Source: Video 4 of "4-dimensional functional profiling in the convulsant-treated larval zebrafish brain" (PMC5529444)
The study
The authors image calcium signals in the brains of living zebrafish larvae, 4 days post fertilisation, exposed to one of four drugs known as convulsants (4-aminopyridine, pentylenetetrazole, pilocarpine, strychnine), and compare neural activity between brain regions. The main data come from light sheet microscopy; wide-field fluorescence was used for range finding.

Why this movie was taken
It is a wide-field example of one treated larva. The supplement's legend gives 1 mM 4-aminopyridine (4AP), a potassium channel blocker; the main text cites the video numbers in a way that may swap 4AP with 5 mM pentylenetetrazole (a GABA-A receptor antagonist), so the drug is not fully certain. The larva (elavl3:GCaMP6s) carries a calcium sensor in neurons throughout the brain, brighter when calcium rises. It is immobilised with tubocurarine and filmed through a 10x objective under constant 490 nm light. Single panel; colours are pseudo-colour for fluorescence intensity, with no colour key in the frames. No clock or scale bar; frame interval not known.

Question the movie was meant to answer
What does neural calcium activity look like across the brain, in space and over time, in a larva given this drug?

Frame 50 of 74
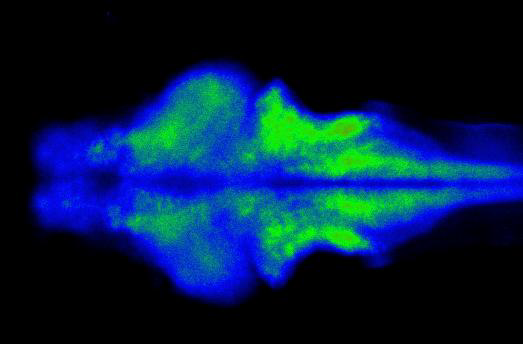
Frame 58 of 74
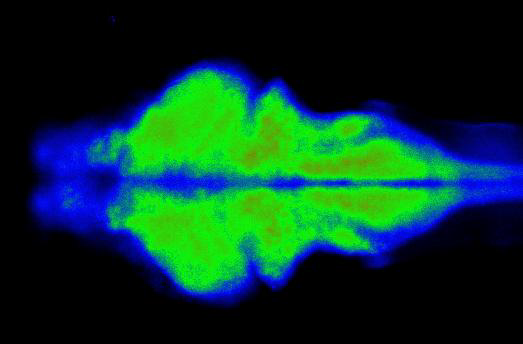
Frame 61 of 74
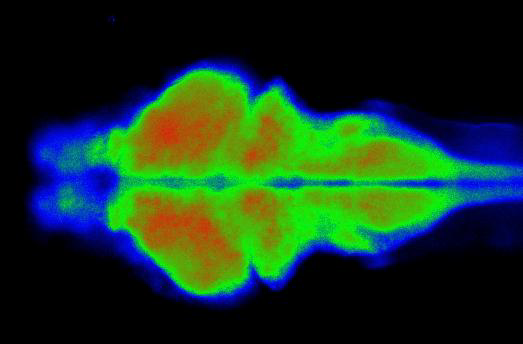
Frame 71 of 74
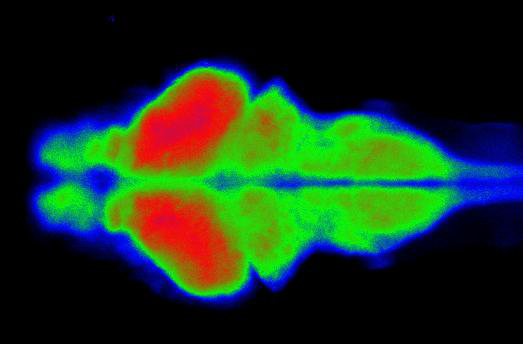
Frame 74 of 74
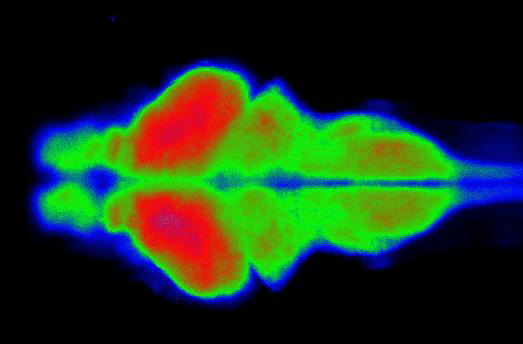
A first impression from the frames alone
The tectal plateau may be a depolarisation-type state rather than a long burst. Seen: tectal calcium climbs over several frames (57, 59, 61, 63), then stays near its maximum to frame 74. It stops at a fairly sharp tectal edge, while cerebellum and hindbrain stay lower and keep fluctuating. Earlier tectal discharges (38, 49) lost most of their added signal soon afterward. Inference: the tectum may have entered a different regime, such as depolarisation block, potassium-driven depolarisation or failed calcium extrusion, instead of firing faster. Against this, both tecta rise together, no travelling front is resolved, and small dips shared with the hindbrain suggest that synaptic drive persists. Sensor saturation and fused bursts are the main alternatives.

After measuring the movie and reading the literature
Slow brain-wide calcium rise under 4AP, already plotted
In the last quarter of the film the midbrain of this one drug-treated fish larva slowly brightens and stays bright; the paper already plots such a rise, and its recordings from three other larvae show that midbrain networks stay electrically active late in the treatment rather than going silent.

The first reader saw tectal calcium climb from frame 57 and stay high, and asked whether the tectum had entered a depolarised state. No voltage or potassium record exists for this larva, so that cause cannot be tested here; what follows rests on one larva and the authors' recordings from others.

The climb is real. On a decoded colour scale the midbrain rises from 1.25 at frame 57 to 2.16 at frame 64 and then stays above 95% of that peak, while the hindbrain falls as low as 64% of its own. No pixel reaches the top of the scale, unlike the PTZ movie; there are no repeated frames and almost no late drift. The burst in frame 49 had gone from the tectum by frame 50. None of the 3 other wide-field movies, untreated, PTZ and strychnine, shows such a plateau.

The rise is brain-wide: 8 of 8 regions end 2.8 to 3.5 times above baseline. Half-rise falls near frames 57-58 in hindbrain and cerebellum, 59 in tectum and 61 in telencephalon; inside the tectum 4 of 4 patches rise together, though a fast front would be missed.

Supplementary Figure 4A plots the same pattern under 1 mM 4AP: a slow midbrain ramp to a plateau, an earlier noisy hindbrain, a smaller forebrain rise, and a projection with red tecta. Its ramp, at 54-63 min by eye, fits frames 57-64 if frames are a minute apart. But strict event matching found only 3 of 6 events (P 0.31), frame 38 missed its spike by about 1.4 min, and spike sizes differ, so it is only probably the same larva. If the spacing is right, the climb lasts six to seven minutes and single-frame bursts are undersampled.

The text describes a slow progression and suggests frequent spiking fused into one elevation. Tectal field potentials in 3 other larvae agree: late in 4AP, events rose from about 0.5 to 3.4 Hz without loss of power. Lasting block would predict fewer or smaller events.

Against this reading, the tectal plateau is smooth, its small ripple may be scattered light, field potentials can reflect synaptic input, and the filtering would hide a steady shift. One light-sheet 4AP larva recovered from a large slow rise within six minutes, against irreversible calcium failure. In mice, 4AP seizures can end in spreading depression, so the rival is sensible but not favoured.

Verdict: observation confirmed, special-state interpretation not supported, phenomenon already in the source paper.

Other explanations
Depolarisation block, spreading-depolarisation-type or potassium-driven state of tectum: about 10%. For: slow rise, smooth plateau, caudal-to-rostral delay between regions; 4AP seizures can end in spreading depression in mouse cortex (PMC8044138, abstract). Against: no front in 4 of 4 tectal patches at this sampling (a fast front would be missed at about 1 frame per min), brain-wide rise, tectal LFP more active in 3 other larvae.
Failed calcium extrusion or early toxicity: about 8%. For: no recovery before the film ends. Against: one 4AP larva on the light sheet shows a large slow rise that returns to baseline within 6 min (Fig 3B), though it is a different, shorter event; 1 mM non-lethal for an hour.
Sensor compression as the main cause of the flat look: about 10%, and a plausible contributor. Not tested; absolute GCaMP range unknown. Against: upper tectum peaks at 3.14 and falls to about 2.98 while the lower keeps rising.
Display artefact, drift or lamp change: under 2%.

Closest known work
PMC5529444 (opened; read in part, four figures viewed): same phenomenon, possibly the same larva, plotted, with the fused-spiking explanation; the passages read do not discuss depolarisation block. What is left as new: only my frame-by-frame regional half-rise order and the ripple comparison, both visible in outline in Supp Fig 4A.
PMC8970338 (opened with keyword search): midbrain LFPs from 4-day larvae with many seizurogenic compounds; the passages returned gave no sustained-depolarisation account.
PMC6424556 (opened with keyword search): PTZ larvae, confocal calcium plus LFP, recurrent ictal-like events; different drug; no sustained plateau passage returned.
PMC8044138 (opened with keyword search; abstract): mouse cortex, 4AP seizures culminate in spreading depression that suppresses the seizure; the rival mechanism in another species.
PMC12295800 (not opened; abstract): 4AP mouse slices, interneuron depolarisation block with potassium accumulation.

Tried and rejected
Display clipping (no grey pixels; PTZ movie is the positive control). Duplicate frames, drift, lamp flicker (unequal relative ripple). Front inside tectum: none in 4 patches at this sampling. Matching movie peaks to Supp Fig 4A: 3 of 6 events, P 0.31, failed. Literature: eight searches found no zebrafish report of depolarisation block under 4AP, within openly licensed papers only.

